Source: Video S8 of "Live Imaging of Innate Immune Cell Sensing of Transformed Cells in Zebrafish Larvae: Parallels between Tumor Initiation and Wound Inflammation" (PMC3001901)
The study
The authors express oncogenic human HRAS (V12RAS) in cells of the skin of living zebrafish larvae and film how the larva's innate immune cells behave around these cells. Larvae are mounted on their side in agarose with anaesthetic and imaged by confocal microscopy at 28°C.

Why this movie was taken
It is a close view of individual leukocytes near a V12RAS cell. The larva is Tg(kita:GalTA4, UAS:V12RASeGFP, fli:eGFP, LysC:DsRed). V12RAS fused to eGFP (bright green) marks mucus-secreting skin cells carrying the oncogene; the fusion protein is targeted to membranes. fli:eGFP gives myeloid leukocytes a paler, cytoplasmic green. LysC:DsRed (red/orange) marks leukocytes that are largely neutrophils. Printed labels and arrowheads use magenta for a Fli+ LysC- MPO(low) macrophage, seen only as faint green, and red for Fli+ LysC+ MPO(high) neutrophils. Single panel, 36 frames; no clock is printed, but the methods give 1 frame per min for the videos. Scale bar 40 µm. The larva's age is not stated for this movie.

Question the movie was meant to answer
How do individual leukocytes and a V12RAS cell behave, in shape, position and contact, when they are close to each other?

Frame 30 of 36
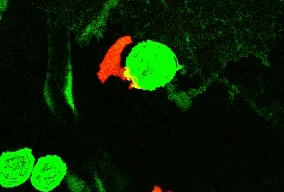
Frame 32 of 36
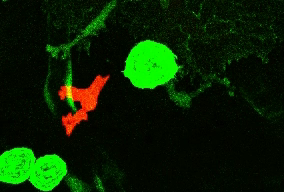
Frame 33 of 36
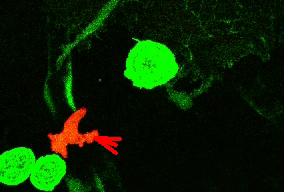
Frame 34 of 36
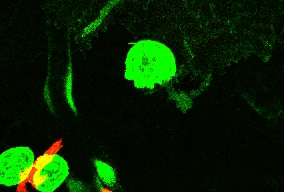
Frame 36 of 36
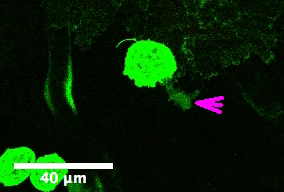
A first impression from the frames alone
A V12RASeGFP-bearing filament grows to about 8 µm with no leukocyte detectable at its tip. Seen: a spike of about 3 µm appears at frame 33, changes angle, then lengthens into a thin bowed filament while no fli or LysC signal above background surrounds its tip. A tether drawn by a leukocyte should have a labelled cell at its end, and a relaxing tether should shorten. Growth with a free end instead suggests active, RAS-driven protrusion, perhaps a long filopodium or cytoneme-like probe. The neutrophil arched over this margin at frames 26-30, so membrane left folded against the cell and springing free late is a real alternative.

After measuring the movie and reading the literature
Cancer-gene skin cell grows an unattended thread
In one zebrafish skin cell carrying a cancer gene, a thin thread lengthens from about 3 to about 10 micrometres with no visible immune cell at its tip, as a filopodium might, although a membrane strand left by a departing immune cell cannot be excluded.

Whether RAS or actin drives this filament could not be tested: the paper offers no matched membrane-eGFP mucus cells, no actin marker and no leukocyte-depleted film at this scale. Some control mucus cells with cytosolic eGFP even show thin tails.

What is seen is one event in one cell. A neutrophil sweeps over the central V12RAS cell, arches around its upper left margin and leaves. At frame 33 a fine green thread projects there, more than twenty times background and present in four successive frames. It measures 3.3, 2.8, 8.3 and about 10 µm, the last depending on a hand-set base. Its tip moves leftward and the thread bows.

Nothing labelled holds the tip. Signal beyond it is at background in frames 34-36, while fine macrophage processes in the same frames are plainly detected. The nearest neutrophil is 34 µm or more away; macrophage-like signal is about 11 µm away or more. An unlabelled cell remains possible.

Video S9 gives the comparison. I followed four filaments there. Two, drawn by a macrophage and a neutrophil, are left bare-ended and shorten. One grows from about 2 to about 7 µm in roughly two minutes, crossing the older tether, with no cell signal at its tip at frames 56-62; earlier frames are obscured by glare. The fourth lengthens just after a faint macrophage passes and is ambiguous, and warns that a drawn filament can look unattended. Overall, two of five filaments lengthen clearly with no leukocyte at the tip.

The serious rival is a strand left by the neutrophil and peeling off the cell. Place and timing fit, and a bright speck, perhaps a shed fragment, lies above the neutrophil as it withdraws. The saturated body would hide such a strand, the segmented body area falls as the filament emerges, and most lengthening occurs in one frame step. Both growing filaments also arose where a leukocyte had recently been. I favour active extension only narrowly, at about 50% against 39%.

The paper already states, citing this movie, that transformed cells extend filopodia towards leukocytes, and that departing leukocytes leave tethers; Figure 5 shows contacts and tethers, not this filament. Dynamic protrusions of HRasV12 epidermal cells are published, as are macrophage-drawn airinemes that later retract. What remains is small: a filament lengthening after the leukocyte has left. Fast, unsaturated three-dimensional imaging with an actin reporter, in cells with and without RAS, would decide it.

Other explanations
(1) Strand left by the neutrophil, unpeeling or springing away from the saturated cell face: about 39%. For: the neutrophil lay over this margin at f26-30 and had left by f32; a green speck (peak 209) sits at (116,45) at f31 just above the neutrophil, close to the later tip position, with fainter specks at (107,60) and (100,79) in f32-33, possibly one shed fragment; most lengthening is one step; body area falls at f33-34; a thin arc hugs the right margin at f30-31. Against: the two clear bare-ended tethers of S9 shorten after release (f46-78 and f97-108), while this one lengthens 2-4 frames after the neutrophil left. 
(2) Drawn by the second macrophage (upper left) or a faint process: about 7%. For: the spike points towards it at f33; the ambiguous S9 left-margin filament grows from 1.9 to 4.6-5.1 µm at f106-108 just after a faint macrophage passes down that margin, with tip green already at 5.5-7.0, so a drawn filament can look unattended. Against: at f34-36 the tip curls down and left, away from the macrophage; no bridge is detected. 
(3) An unlabelled cell holds the tip: about 3%; these labels cannot show it. 
(4) Codec, splice or noise: below 1%.

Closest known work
Nearest: PMC3001901 (source, opened): the same cells, filopodia and tethers, always in relation to leukocytes; what is left as new is one filament that lengthens after the leukocyte has gone, plus one like it in S9. PMC4221567 (opened at 'protrusion' passages): HRasV12 epidermal cells of 3.5 dpf zebrafish have dynamic protrusions while HRasWT cells keep their shape; 10 min intervals; different epidermal cells, no filament followed against leukocyte position in those passages. PMC7479939 (opened at passages): airinemes, filaments pulled by skin macrophages that later detach and retract; supports the tether rivals, differs in shortening after release. PMC3398414 and PMC8120001 (opened by word search): no match for filopodia, protrusion or tether. PMC5821457 and PMC8664939: abstract openings only; no free filaments described there.

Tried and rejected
Automatic spike census over all frames: too many false hits from overlaps, macrophage processes and texture; so other brief spikes in S8, such as a 3 µm one at the lower left at f3 and one on a neighbouring cell at f17 where a macrophage process had been, were noted but not counted. Automatic S9 lengths broke at crossings; f56 and f58 path values (about 12 µm) ran through the body and were discarded, f50 (0.8 µm) is at the noise floor. Control comparison: S3A mucus cells carry cytosolic eGFP and some show thin tails even so, which speaks against assuming that thin processes need RAS; S2A GAP43-eGFP cells show none at coarse scale but are another cell type.

